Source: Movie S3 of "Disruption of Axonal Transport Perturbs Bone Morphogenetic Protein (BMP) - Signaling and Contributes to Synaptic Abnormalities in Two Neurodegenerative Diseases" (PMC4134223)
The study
The authors use Drosophila larvae to ask how transport along axons by the motors kinesin-1 and dynein relates to BMP signalling and to synapses at the neuromuscular junction, in motor mutants and in larvae expressing human disease proteins.

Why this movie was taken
It belongs to a set comparing TKV-GFP in larvae with normal motor levels and in larvae lacking one gene copy of a motor subunit. Here the larva is klc−/+ (one mutant copy of kinesin light chain, described as a 50% reduction). TKV (Thick veins) is a BMP receptor; the GFP tag, expressed in neurons with a GAL4 driver, appears bright on grey. Axons in segmental nerves of dissected third-instar larvae were filmed live with a 100× objective. Single panel; in the matching figure cell bodies lie to the left and synapses to the right, which probably applies here. 150 frames; the printed clock runs from 0 to 74.7 s (about 0.5 s per frame), although the caption says 0.2 s per frame. No scale bar; methods give 0.126 µm per pixel, if the file was not resized.

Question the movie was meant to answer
How is TKV-GFP distributed along these axons, and does it move, in which direction and how, when kinesin light chain is reduced?

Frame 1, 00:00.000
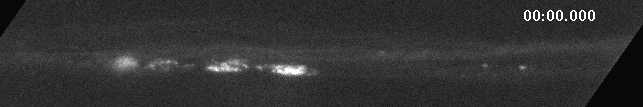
The larval motor neurons send their axons from the ventral ganglion to body-wall muscle, bundled in the segmental nerve. In these axons microtubule plus ends point toward the synapse, so kinesin-1 (heavy chains plus cargo-binding light chains) carries vesicles outward and dynein carries them back. TKV is made in the cell body and must be delivered to the neuromuscular junction, where muscle-derived BMP (Gbb) activates it with its partner receptors. Other work suggests that active receptors return in endosomes to sustain phosphorylated Mad signalling in the nucleus (PMC5802963). With one klc copy lost, the movie tests whether roughly half the light chain still supports this traffic.

At the start, the axons hold TKV-GFP very unevenly. The densest pool, roughly half the light above background, sits in a row of elongated, granular accumulations, probably many vesicles packed together and the larger ones about 3 to 5 µm long if the scale holds, on what is probably the cell-body side. The rest of the nerve carries a faint haze, partly out-of-focus receptor or tissue glow, with two clear isolated puncta and several much dimmer spots, the size expected of single vesicles or small groups. The accumulations could be stalled cargo jamming an axon, but receptor held in stationary endosomes or heavy overexpression could look similar. One frame cannot show which puncta are moving, or in which direction.

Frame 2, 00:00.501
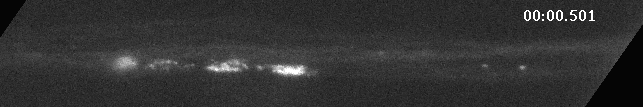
The TKV-GFP cargo did not visibly move in this half second. The large accumulations keep their outlines and internal grain, and the two isolated puncta on the probable synaptic side stay where they were. In other studies of fly larval axons, motor-driven vesicles often run at around 1 µm/s, which here would be a shift of roughly half a micrometre, or about four pixels if the scale holds. The two puncta therefore were probably not in a fast run during this interval, though they could be pausing between runs, as axonal vesicles commonly do.

The stillness of the accumulations fits either jammed cargo or receptor held in stationary endosomes, so it does not separate the two. Dim single vesicles could still be moving within the faint haze, where noise would hide them. So short a step says little about the effect of losing one klc copy.

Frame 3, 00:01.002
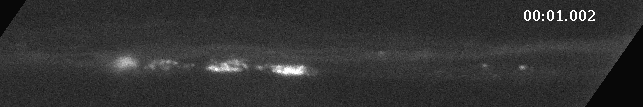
The TKV-GFP cargo again shows no clear displacement. Both isolated puncta on the probable synaptic side, and a fainter one between them and the accumulations, hold their positions. Over the full second since the start, a vesicle running steadily at about 1 µm/s would have gone roughly eight pixels if the scale holds, so these puncta are more probably paused, tethered or bound by motors that are not making headway than in a sustained run. A second is still within the pauses axonal vesicles commonly make, so it does not point to the loss of one klc copy.

The large accumulations keep their shape and spacing, with changes in their grain no larger than noise. No punctum visibly leaves or joins them, so any exchange of receptor with the rest of the axon is either slower than this or carried by vesicles too dim to see.

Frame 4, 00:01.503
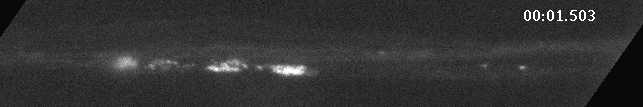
The motors are probably moving at least one dim TKV-GFP vesicle, although the bright cargo stays put. On the cell-body side of the accumulations, in a neighbouring axon or another plane, a faint spot now lies about 0.4 µm farther toward the probable synapse than at the start, if the scale holds. That is about 0.25 µm/s, slower than a typical fast run, and the spot is barely above the haze, so this single step is only suggestive. Elsewhere the haze is mostly speckle in which a vesicle could hide.

The two isolated puncta on the probable synaptic side and the fainter one nearer the accumulations are where they were, now 1.5 s into the record, when a steady run at about 1 µm/s would have carried them about 1.5 µm. A shared state such as tethering or docking on a stationary organelle is a little likelier than three coincident pauses, but pauses of this length remain ordinary for axonal vesicles. The accumulations keep their outlines and gaps, and no punctum is seen crossing those gaps. Nothing here yet bears on whether reduced kinesin light chain slows TKV delivery.

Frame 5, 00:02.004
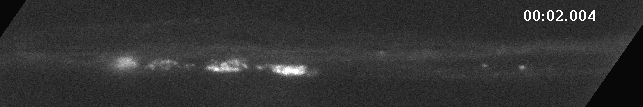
The larger TKV-GFP cargo stays in place for another half second, while the dim vesicle on the cell-body side of the accumulations keeps edging toward the probable synapse. It has now gone about half a micrometre in 2 s, if the scale holds, and its advance over successive frames favours slow kinesin-driven movement over noise or random wander. It lies to the side of the accumulations, so it may belong to another axon in the bundle and need not be feeding them.

Both isolated puncta on the probable synaptic side, and the fainter one nearer the accumulations, have not shifted, when a steady run at about 1 µm/s would have covered 2 µm. They do not visibly wander either, so they are probably held by the microtubules or a stationary organelle. That is only weak evidence, because crowded axoplasm alone would keep a free vesicle to a pixel or two of drift in this time. The accumulations keep their outlines, and no punctum is seen leaving or joining them. The bright receptor is therefore a stationary pool so far, but 2 s is too short to tell long pauses from permanent arrest, or to blame the reduced kinesin light chain.

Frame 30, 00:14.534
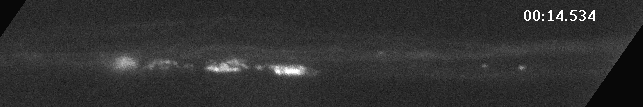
The motors keep moving dim TKV-GFP vesicles past a bright pool that stays parked. The faint vesicle on the cell-body side travels about 3 µm toward the probable synapse at roughly 0.25 µm/s, then stops at about 13 s beside the diffuse accumulation. Another, running alongside the brightest accumulation, creeps the same way at about 0.1 µm/s without stopping, so at least one path past the accumulations is open, probably a neighbouring axon. Near the isolated puncta, fainter spots appear to run at about 0.7 µm/s toward the cell body and, from about 10 s, at about 0.9 µm/s toward the synapse, so fast kinesin-like and dynein-like movement has probably not been lost.

Both isolated puncta, and the fainter one nearer the accumulations, sit within about a pixel of their earlier positions. With other vesicles moving around them, they are more probably anchored, for instance on a stationary endosome, or held by motors that make no headway, than caught in brief pauses. The accumulations keep their outlines, gaps and coarse grain, with no net growth or dispersal. Stationary receptor pools can also occur in axons with normal motor levels, so this persistence alone does not implicate reduced kinesin light chain.

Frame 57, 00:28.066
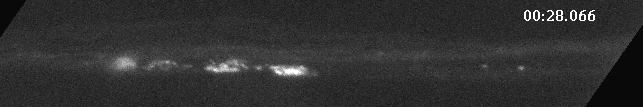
The TKV-GFP vesicle in the outer isolated punctum makes a short excursion and returns. Between about 17 and 23 s it slides some 0.3 µm toward the probable synapse, holds for 2 to 3 s, then comes back to its starting place within about 2 s. Its inner neighbour stays still, so the nerve did not simply shift. A return to the same spot suggests an elastic tether pulled by a motor that then let go, though opposing motors could do the same. The fainter punctum nearer the accumulations stays lit at a fixed place.

Dim vesicles go on moving around this parked cargo. One near the isolated puncta covers about 4 µm toward the cell body at roughly 0.3 µm/s, as dynein would carry it, and the one beside the brightest accumulation continues synapse-ward at about 0.1 µm/s. The vesicle that had stopped beside the diffuse accumulation stays stalled, slipping back slightly. The accumulations keep their outlines and gaps. Cargo arriving at a jam without matching loss should slowly enlarge it, and no enlargement is visible, so any jam is growing too slowly to show, or supply and removal are balanced. Stationary endosomes would look the same.

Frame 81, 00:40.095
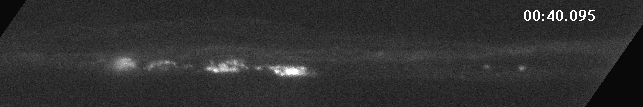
The inner isolated TKV-GFP punctum starts to move toward the probable synapse only at the end of this interval. After holding its place, it advances about 0.2 µm between roughly 38.5 and 40 s, while the outer punctum stays put and the cell-body-side accumulations drift a fraction of a micrometre the other way. Nerve creep therefore does not explain it, and a brief motor pull on this one vesicle or slack in its tether probably does.

A dim vesicle in the gap on the cell-body side of the larger central accumulation creeps about 1 µm toward that accumulation over some 25 s, and by 40 s is lost at its near edge. It probably reached the cluster, so the accumulations may still receive cargo, slowly, but its final merging is hidden by their glow. The vesicle that had stalled beside the diffuse accumulation moves forward again about 1 µm and stops. The one beside the brightest accumulation keeps its slow pace. The small punctum between the two brightest accumulations stays in its gap, neither merging nor leaving, which favours anchoring for that spot. A jam and stationary endosomes remain indistinguishable, and the role of reduced kinesin light chain is still open.

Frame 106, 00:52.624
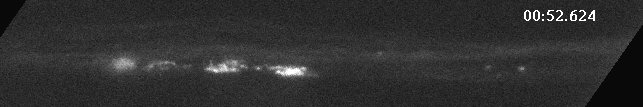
The inner isolated TKV-GFP punctum continues its small step and then hesitates. It gains about 0.3 µm more toward the probable synapse by 47 to 48 s, slips back about 0.1 µm, and rests there at 52 s, while the outer punctum does not move. Its brightness is nearly unchanged, so a focus change is not needed to explain the shift. The vesicle may be pulled by motors making little headway, or shifting on a loose tether. At about 0.02 µm/s on average this is not a run.

Transport continues in dim vesicles. On the cell-body side two of them move toward the probable synapse, one at about 0.1 µm/s and one approaching the diffuse accumulation, while a third that started earlier slows and stops short of that accumulation. In an axon on the other side of the bundle, a faint spot sets off toward the cell body at about 0.5 µm/s from about 43 s. The accumulations keep their gaps, and the small punctum between the two brightest holds its place, although the grain of the brightest one is slowly rearranging inside its outline. The bright pool shows neither clearance nor growth, which leaves jam, stationary endosomes and the role of kinesin light chain unresolved.

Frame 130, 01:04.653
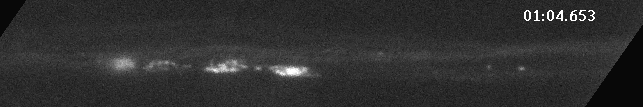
The inner isolated TKV-GFP punctum reaches its farthest point, about 0.7 µm synapse-ward of its starting place at about 60 s, then begins to slip back, while the outer one does not move. The forward shift therefore did not develop into a run, which fits slack in a tether or an unproductive pull better than sustained kinesin-1 transport.

Dim vesicles show that the motors still work in other places. A faint spot in an axon across the bundle finishes a run of about 10 µm toward the cell body at roughly 0.5 µm/s, as dynein would drive it. On the cell-body side, a vesicle moving synapse-ward reaches the edge of the diffuse accumulation at about 57 s, and that edge brightens for several seconds, so the cluster has probably caught one more vesicle. Another waits about 1.5 µm short of the same edge. The vesicle beside the brightest accumulation passes it at its steady 0.1 µm/s. The accumulations otherwise keep their gaps, and the pool has neither drained nor grown beyond slow fading, so most of it is probably anchored or jammed. The share due to reduced kinesin light chain cannot be read from this larva alone.

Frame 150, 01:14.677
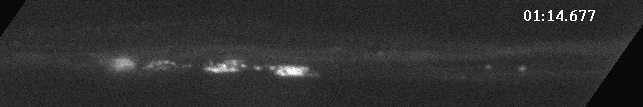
The bright TKV-GFP cargo ends the record, at 74.7 s, still parked, while dim vesicles around it still move. The inner isolated punctum has slipped back about 0.1 µm since 64 s and keeps a net synapse-ward shift of about 0.4 µm; the outer one has stayed put. This partial return fits slack on a tether or a weak back-and-forth pull.

The vesicle that earlier moved synapse-ward and stalled beside the diffuse accumulation now reverses, and in the last 5 s runs back toward the cell body at about 0.5 µm/s, probably as dynein takes over from kinesin-1. Another vesicle remains stopped about 1.5 µm short of that accumulation.

A small spot separates from the cell-body-side edge of the brightest accumulation at about 67 s and persists. The spot barely moves, while the receptor between it and the main mass thins out, so it was probably left behind as that accumulation rearranged rather than newly delivered.

In this klc−/+ larva the brightest receptor is thus clustered and nearly immobile, alongside mostly slow traffic that is more often synapse-ward than not. That is consistent with impaired transport, but jammed cargo and stationary endosomes remain indistinguishable.

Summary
Larval motor neurons make the BMP receptor TKV in the cell body. Kinesin-1 should carry it outward to the neuromuscular junction, and dynein should bring it back. In this klc−/+ larva, the densest TKV-GFP sits in a row of granular accumulations on the probable cell-body side, with two clear isolated puncta beyond them. These stay parked for 75 s. The outer punctum slides 0.3 µm synapse-ward and returns (17 to 23 s), and the inner one shifts up to 0.7 µm from 38 to 60 s, then partly back. Around them, much dimmer vesicles move throughout, mostly synapse-ward at about 0.1 to 0.25 µm/s, with a few faster ones both ways. One probably joins the diffuse accumulation at about 57 s, another stops short of it, and one stalled beside it reverses in the last seconds. The pool neither drains nor clearly grows, so it is probably anchored or jammed.

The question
The movie answers partly. TKV-GFP is distributed very unevenly: accumulations about 3 to 5 µm long if the scale holds, sparse puncta and a haze. The bright cargo is nearly stationary, but dim vesicles do move: one passes the brightest accumulation steadily for the whole record at 0.1 µm/s, and another runs about 10 µm toward the cell body at 0.5 µm/s (43 to 63 s). Transport is therefore slowed or selectively blocked, not abolished. The set's normal-motor movie shows no accumulation this compact and bright. The same measurement finds many more track segments there at 0.5 µm/s or faster (24 against 3), although puncta also park. Its dynein-reduced counterpart also has large stationary accumulations. This fits an effect of motor dosage, as does work in cultured fly neurons where halving kinesin-1 increased static blocks (PMC4039462). These are single movies with different brightness, so they do not prove the cause, and the cell-body and synapse sides are still inferred.

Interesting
1. Vesicles meet the accumulations differently: one passes alongside, one probably joins the diffuse one, one halts about 1.5 µm short, and one turns back. The passers probably lie in neighbouring axons, while the others could be queueing at a partial jam. Confidence is moderate for the movement, low for which axon each belongs to. Labelling single axons and photobleaching an accumulation, to see whether arrivals refill it, would test this.

2. The two isolated puncta each make a small excursion at a different time and return wholly or partly. They could be tethered vesicles tugged by motors, or vesicles under opposing motors. Confidence is moderate that the shifts are real, because one neighbour stays still each time. Faster tracking with a microtubule marker, with and without further motor reduction, would show which.

3. The three accumulations nearest the cell body drift together by about 0.3 µm, probably slight nerve creep, whereas the brightest rearranges inside, loses receptor near its cell-body-side edge and leaves a small spot there. It may be a loose vesicle cluster rather than one fixed compartment; dynamic as well as static blocks were seen in culture (PMC4039462). Confidence is low. Rab5, Rab7 and Rab11 markers, Z-stacks and electron microscopy could separate endosomes from jams.

